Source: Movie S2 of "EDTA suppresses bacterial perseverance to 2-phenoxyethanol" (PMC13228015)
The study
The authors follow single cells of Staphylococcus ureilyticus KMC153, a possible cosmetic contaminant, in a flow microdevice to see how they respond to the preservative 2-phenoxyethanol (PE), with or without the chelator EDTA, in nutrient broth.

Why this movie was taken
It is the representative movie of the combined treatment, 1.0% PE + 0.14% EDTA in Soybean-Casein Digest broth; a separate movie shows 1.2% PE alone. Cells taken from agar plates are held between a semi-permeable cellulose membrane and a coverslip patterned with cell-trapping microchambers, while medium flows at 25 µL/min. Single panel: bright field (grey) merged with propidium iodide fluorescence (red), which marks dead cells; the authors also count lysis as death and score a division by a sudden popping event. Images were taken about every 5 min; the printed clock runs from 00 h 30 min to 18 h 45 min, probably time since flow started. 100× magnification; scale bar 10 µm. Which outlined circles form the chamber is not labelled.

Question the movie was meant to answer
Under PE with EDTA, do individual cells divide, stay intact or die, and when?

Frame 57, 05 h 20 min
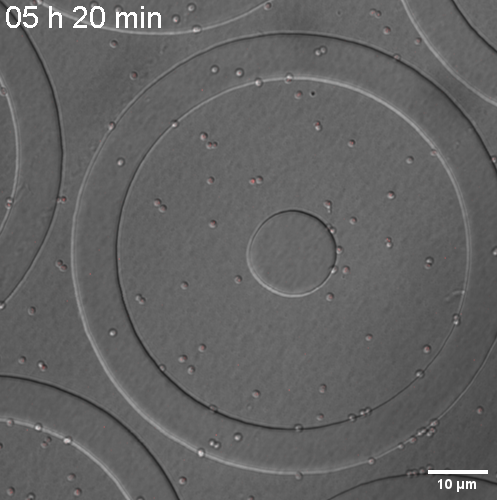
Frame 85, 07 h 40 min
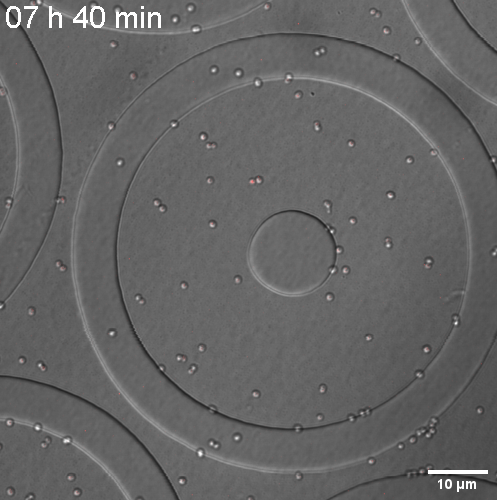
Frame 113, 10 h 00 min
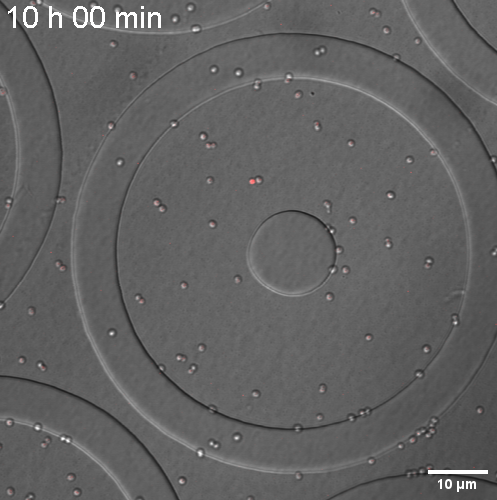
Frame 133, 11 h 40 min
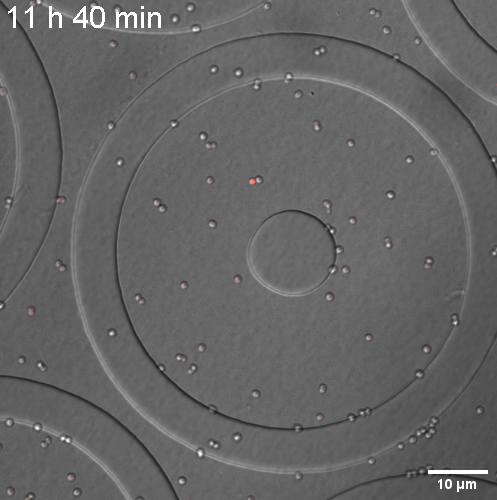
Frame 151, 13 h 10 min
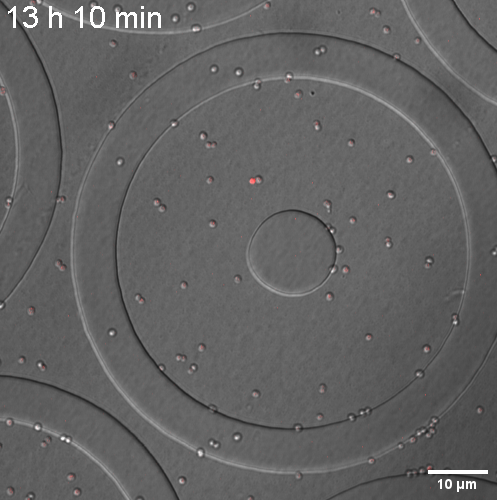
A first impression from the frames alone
A weakly propidium-iodide-positive coccus still separates into two cells after about 14 h of PE + EDTA. Frames: this cell is slightly elongated from the start, carries weak dye signal in many frames from about 3 h 45 min, is still one body at 14 h 40 min and is a doublet by 14 h 50 min that persists to the end. Two other weakly stained inner-zone cells split at about 5 h 40 and 5 h 50 min. Knowledge: propidium is normally read as a death marker, but weak uptake by viable cells has been reported, for example at high membrane potential. Inference: a low threshold would score this coccus dead about 11 h before it completed cell separation. Separation may need only residual wall hydrolysis and turgor, so it proves an intact mechanical state rather than viability.

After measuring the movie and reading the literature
Faint red coccus separates late under preservative
One bacterium held in preservative plus EDTA snapped into two at 14 h 50 min; the faint red signal it carried was present in all 21 cells counted, so it does not by itself mark death, and in this cell it already lay in two patches hours before the snap.

First, what is missing: no raw fluorescence, dye-free control, focal stack, septum stain or regrowth test exists here, so the origin of the faint red and the presence of a septum are untested.

The event is real. A slightly elongated coccus stays one body to 14 h 45 min and is a doublet at 14 h 50 min, lasting to the end. It was the only split I detected after frame 96.

The reader's idea that this cell was specially stained does not hold. Faint red is above background in 21 of 21 counted inner-zone cells, 17 of which never split, and it starts in all of them at frame 29, after a clock gap and a focus change. This cell is unremarkable in the ranking, roughly a tenth of the one bright cell nearby. A threshold that called it dead would call all 21 dead; the authors report 3.7% dead, so they evidently did not use one. It is not bright-field leakage, but dye inside, dye on the surface and autofluorescence remain open. PE alone looks less red early on, with unmatched scaling.

The faint signal does show something about the split. In this cell it lies in two patches from frames 44-58 on, 9-10 h before the pop, and more clearly from frame 106. With the same estimator 0 of 17 unsplit cells show this in those windows. Among the four isolated splitters the count is mixed: two show it beforehand, one does not, one is unresolved. An earlier estimator gave one unsplit cell a late dip, another was too loose to use, and the final rule was set after that failure. So I claim it for this cell, and not as a rule. The plain reading is that the contents were partitioned early and the late event was mechanical release. This supports the reader's caution that separation does not prove viability. Two nucleoids without a closed septum would look the same.

At the pop the upper patch nearly vanishes while that daughter brightens. Defocus fits: 5 of 5 doublets with a very bright daughter have less red in it, though only 6 of 9 doublets overall follow and there is no correlation across cells.

The source paper reports late single divisions as a class (Fig 4C); Fig S1 adds only counts. Staphylococci stalled with complete septa are known under anandamide and oxacillin, and misleading PI in viable staphylococci is known. What is left is one cell's long wait between partition and separation: a modest new case of a known kind.

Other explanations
Rivals for the red:
1. Weak PI entry through an envelope loosened by PE + EDTA (0.4). For: red rises over hours, looks weaker in PE alone. Against: no dye-free control, scaling unknown, focus changed too.
2. Autofluorescence, or dye on the wall or on surface nucleic acid (0.4). For: present in 21 of 21. Against: central patches, two in some dividing cells. Not excluded.
3. Bright-field leakage or merge artefact (0.05). Against: ring edges and a dark particle carry none.
Remainder: mixtures.
Rivals for the split:
4. Segregated nucleoids without a closed septum, with septum closure finished late (0.25). Cannot be separated from the best reading here.
5. Two daughters already apart but overlapping in depth (0.1). No focal stack.
6. Fresh growth round just before the pop (0.05). Against: patches hours earlier.
Strong reading, a dying cell that divided (0.1): its red is within the range of its neighbours and never nears the bright cell; no lysis by 18 h 45 min; but viability is untested.
Real dye loss from one daughter at the pop (0.15): its body persists; defocus is simpler, but the across-cell test found no link between brightness and red (rho -0.13, p 0.48, n 33).

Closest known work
PMC8062478 (opened, passages) is nearest: anandamide raises the share of S. aureus with complete septa but unseparated daughters and raises PI only slightly. Left as new here: a different species and agent, and one live cell followed from a two-patch state to a pop 9-10 h later.
PMC6760813 (opened, passages): oxacillin delays splitting of S. aureus cells with completed septa.
PMC13228015 (source, opened): late single divisions under PE + EDTA, by class.
PMC6482146 (opened, passages): viable adherent S. epidermidis largely PI-positive, through extracellular nucleic acid; cites PI entry at high membrane potential (that paper not opened).
PMC5007472 (opened, passages): PI perfusion in a microfluidic device; antibiotic-stressed C. glutamicum with one PI-positive and one tolerant half. No weakly stained cell later separating in the passages read.
PMC4685271 (opened, passages): PI-permeable Shewanella can repair the membrane.
PMC4999543 (abstract only): fast mechanical daughter separation in S. aureus and other bacteria.

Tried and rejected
Repeated frames: none. Saturation: daughters' mean grey is at most about 183, so it does not hide the lost lobe. Elongation ratio: varied with focus in controls, not used. Brightness against red over 33 cells: no correlation. Lobe estimators: the a check bootstrap was unstable; checks used hand-set centres, and a check gave one unsplit cell a dip of 0.40; the a check search over angle and centre failed, calling 7-14 of 17 unsplit cells lobed because it accepted tiny bumps at the cell edge. A check repeats that search for every cell but requires the second lobe to be at least 35% of the first. That rule was set after seeing a check fail, so the separation from controls is not a blind test. Automatic S1 split search failed.

